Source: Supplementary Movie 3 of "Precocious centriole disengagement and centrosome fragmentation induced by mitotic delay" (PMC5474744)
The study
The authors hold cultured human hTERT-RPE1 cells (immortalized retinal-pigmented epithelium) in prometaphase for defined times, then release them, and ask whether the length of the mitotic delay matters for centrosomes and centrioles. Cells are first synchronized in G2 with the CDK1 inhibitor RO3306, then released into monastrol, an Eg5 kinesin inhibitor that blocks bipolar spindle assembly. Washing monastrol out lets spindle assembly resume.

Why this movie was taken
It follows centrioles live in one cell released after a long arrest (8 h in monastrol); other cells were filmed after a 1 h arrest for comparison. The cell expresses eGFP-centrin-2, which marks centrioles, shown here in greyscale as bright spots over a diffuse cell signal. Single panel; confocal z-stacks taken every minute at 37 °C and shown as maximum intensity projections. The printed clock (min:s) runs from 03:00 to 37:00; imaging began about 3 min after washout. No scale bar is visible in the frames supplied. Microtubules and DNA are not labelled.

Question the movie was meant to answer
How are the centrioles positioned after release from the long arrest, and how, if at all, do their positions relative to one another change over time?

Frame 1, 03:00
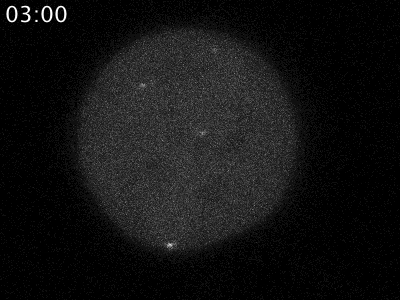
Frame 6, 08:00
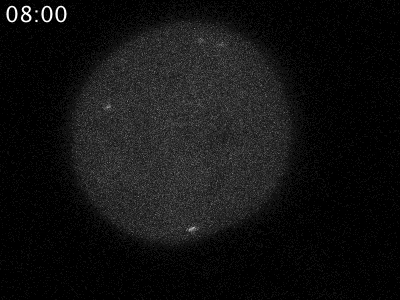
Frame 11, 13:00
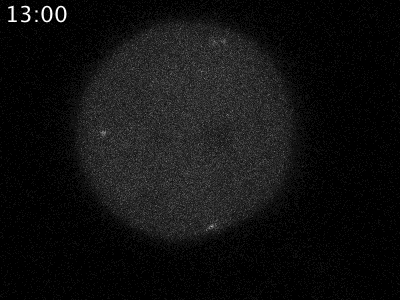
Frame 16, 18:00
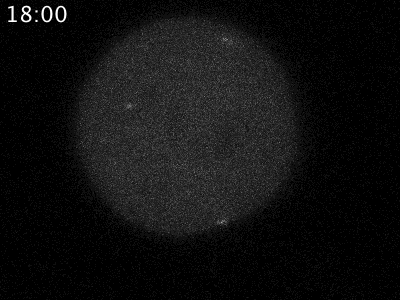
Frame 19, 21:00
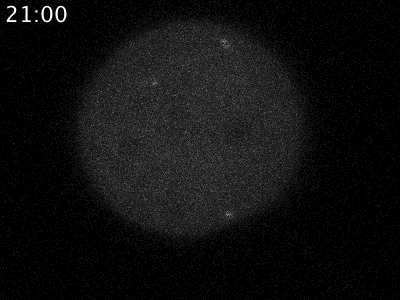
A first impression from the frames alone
Centrioles already span the cell when Eg5 is only starting to recover, and the span then shortens. Frames: 3 min after washout the brightest and the opposite marginal centriole both lie at the cell edge, roughly 90% of a cell diameter apart. Their span then falls in steps to about 80% by 21:00 and two thirds by the end. Knowledge: Eg5 pushes poles apart, and cells without it usually have a monopolar array with centrosomes close together. This cell runs the other way: the separation precedes most of the Eg5 recovery, and the spindle seems to form by drawing widely spread poles inward. Inference: during the long arrest an Eg5-independent force, such as cortical dynein, Kif15 or actin flow, may have carried centrioles to the cortex. The starting span cannot come from tilt, which only shortens a projected distance. Later shortening could include tilt, and part of it falls at the recording discontinuity at 22:00.

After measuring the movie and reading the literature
Scattered centrioles start at opposite cell edges
In one of three filmed cells (one of two held 8 h with the Eg5 motor blocked), the centrioles that later mark the two spindle poles already sat near opposite cell edges 3 minutes after the drug was removed and then appeared closer together in flat projection; whether they were apart before removal was not filmed, and centriole scattering in such arrests is already known.

First, what is missing. The claim that the centrioles were apart before Eg5 recovered needs images before washout, and the claim that the spindle really shortens needs 3D positions. Neither is supplied. The pattern is seen in one of three cells, and in one of two arrested for 8 h.

In that cell, 3 min after washout, the brightest centriole lies at the bottom edge (0.97 of the cell radius) and another near the top (0.84), 0.90 of a cell diameter apart. Outline choice changes this only between 0.87 and 0.91. The span is flat to 7 min, then falls to 0.79 at 21 min and 0.63 at 37 min, with partial rebounds at 16-19 and 27-29 min. The observation is real. Between 21 and 22 min the recording breaks: the cell jumps 13 px, brightness drops 16%, and about a fifth of the shortening falls there. The later decline is weak.

The other movies go the other way. The 1 h cell opens from 0.25 to 0.55 and ends at 0.36. The other 8 h cell opens from 0.33 to 0.42 between its brightest spots. Shortening after a peak thus also occurs after a short arrest.

The best reading for this cell is that disengaged centrioles had scattered during the arrest and were then gathered into a spindle. Seo et al. (PMC4583256) saw centrioles separate in cells still in an Eg5 inhibitor, reduced by nocodazole, and proposed microtubule pulling. The flat early span fits. Against it, one centriole here moves fast enough that separation in the first 3 min remains possible, and tilt is geometrically allowed. An elongated dark shadow between the poles, probably chromosomes, limits tilt to about 26-37 degrees if read as a plate, which favours some real shortening; it is noisy. Dynein, Kif15 and actin are untested.

The source paper shows this cell in Fig 2b and says its centrioles were 'initially separated by large distances' before re-associating, by HSET in its view. It plots within-pair distances up to about 12-15 um in fixed cells. I found no mention of cortical position, pole span or inward movement. RPE-1 metaphase spindles elsewhere measure 15.1 um, so the starting distance, about 15.5 um on a borrowed scale bar, is not remarkable by itself; its timing might be.

Verdict: a true observation in one cell, an interpretation partly supported, mostly an extreme case of known centriole scattering. What is left as new is the cell-wide start and projected inward course in a single cell.

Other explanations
1. Flew apart in the first ~3 min as Eg5 recovered (about 0.25). FOR: the centriole speed above, roughly 1-2 um/min on the borrowed scale; two moving oppositely could cover about 10 um; imaging start is only approximately 3 min. AGAINST: span is flat from 3 to 7 min and the other cells open far more slowly.

2. Shortening is mostly tilt or cell roll (about 0.35). FOR: projection only; in a spherical cell enough z offset is available (0.45 D needed and 0.53 available at 21 min; 0.65 needed and 0.76 available at the end; my geometry); the 22 min step comes with a cell and brightness jump. AGAINST: both poles would have to be near opposite upper and lower surfaces. The shadow is 67 x 29 px at 26-29 min and 50 x 30 px at 30-37 min, implying tilt up to about 26 and 37 degrees, so 3D span up to about 0.78 and 0.83 D, still under 0.90. This bound is weak: the shadow is noisy, and oblique and smaller at 22-25 min.

3. Ordinary overshoot and settling (0.4; compatible with the main reading). The 1 h cell also shortens after its peak, 0.55 to 0.36 D, perhaps also tilt. So shortening alone is not special to long arrest.

4. Spindle never fully monopolar, e.g. centrosomes separated before nuclear envelope breakdown (0.2; overlaps with the main reading). Described in HeLa lines that grow without Eg5; untested here.

5. Detection or outline artefact (under 0.05): tracked in all 35 frames; outline threshold does not matter.

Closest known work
- PMC4583256 (passages opened), Seo et al. 2015, NEAREST. Same: centrioles separate and scatter in cells held in an Eg5 inhibitor, mostly by 8 h; nocodazole reduces it; microtubule pulling proposed; HeLa and RPE1 used. Left as new: the near cell-wide span 3 min after release and its later projected shortening, in one live cell.
- PMC5474744 (opened), source paper: shows this cell, wide separation then re-clustering; span not measured.
- PMC5748979 (opened): live 3D tracking of extra centrosomes that wander, then cluster by HSET; possible cortical pulling discussed. Differs: extra centrosomes, no Eg5 block.
- PMC9393730 (opened): RPE-1 metaphase spindle 15.1 um, so a span of about 15.5 um is not in itself abnormal; Eg5 inhibition in prophase or metaphase gives monopolar spindles. Differs: no long arrest and release.
- PMC5509784 (opened): Eg5-independent bipolarity by prophase dynein and Kif15; inward pushing by astral microtubules suggested. Differs: HeLa, no centriole scattering.
- PMC4490568, PMC10541884 (opened): Eg5 antagonists; premature disengagement with transient multipolar spindles. Less close.

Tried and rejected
- Outline artefact: rejected.
- Repeated frames: none found; a real recording discontinuity at 22 min.
- Cell growth as the cause of the falling ratio: rejected, radius nearly constant.
- Bleaching: brightness falls to 0.62 of start, but both poles remain trackable.
- Excluding tilt by geometry: FAILED; the shadow gives only a weak bound.
- Excluding a fly-apart before filming by speed: FAILED, because one centriole here is fast enough.
- Repeat in the other 8 h cell: FAILED, it opens outward.
- Automatic widest-pair span in movie 2 is unreliable from about 21 min because noise maxima enter; only the two brightest spots were used there.
- Sister pairs cannot be told from brightness.

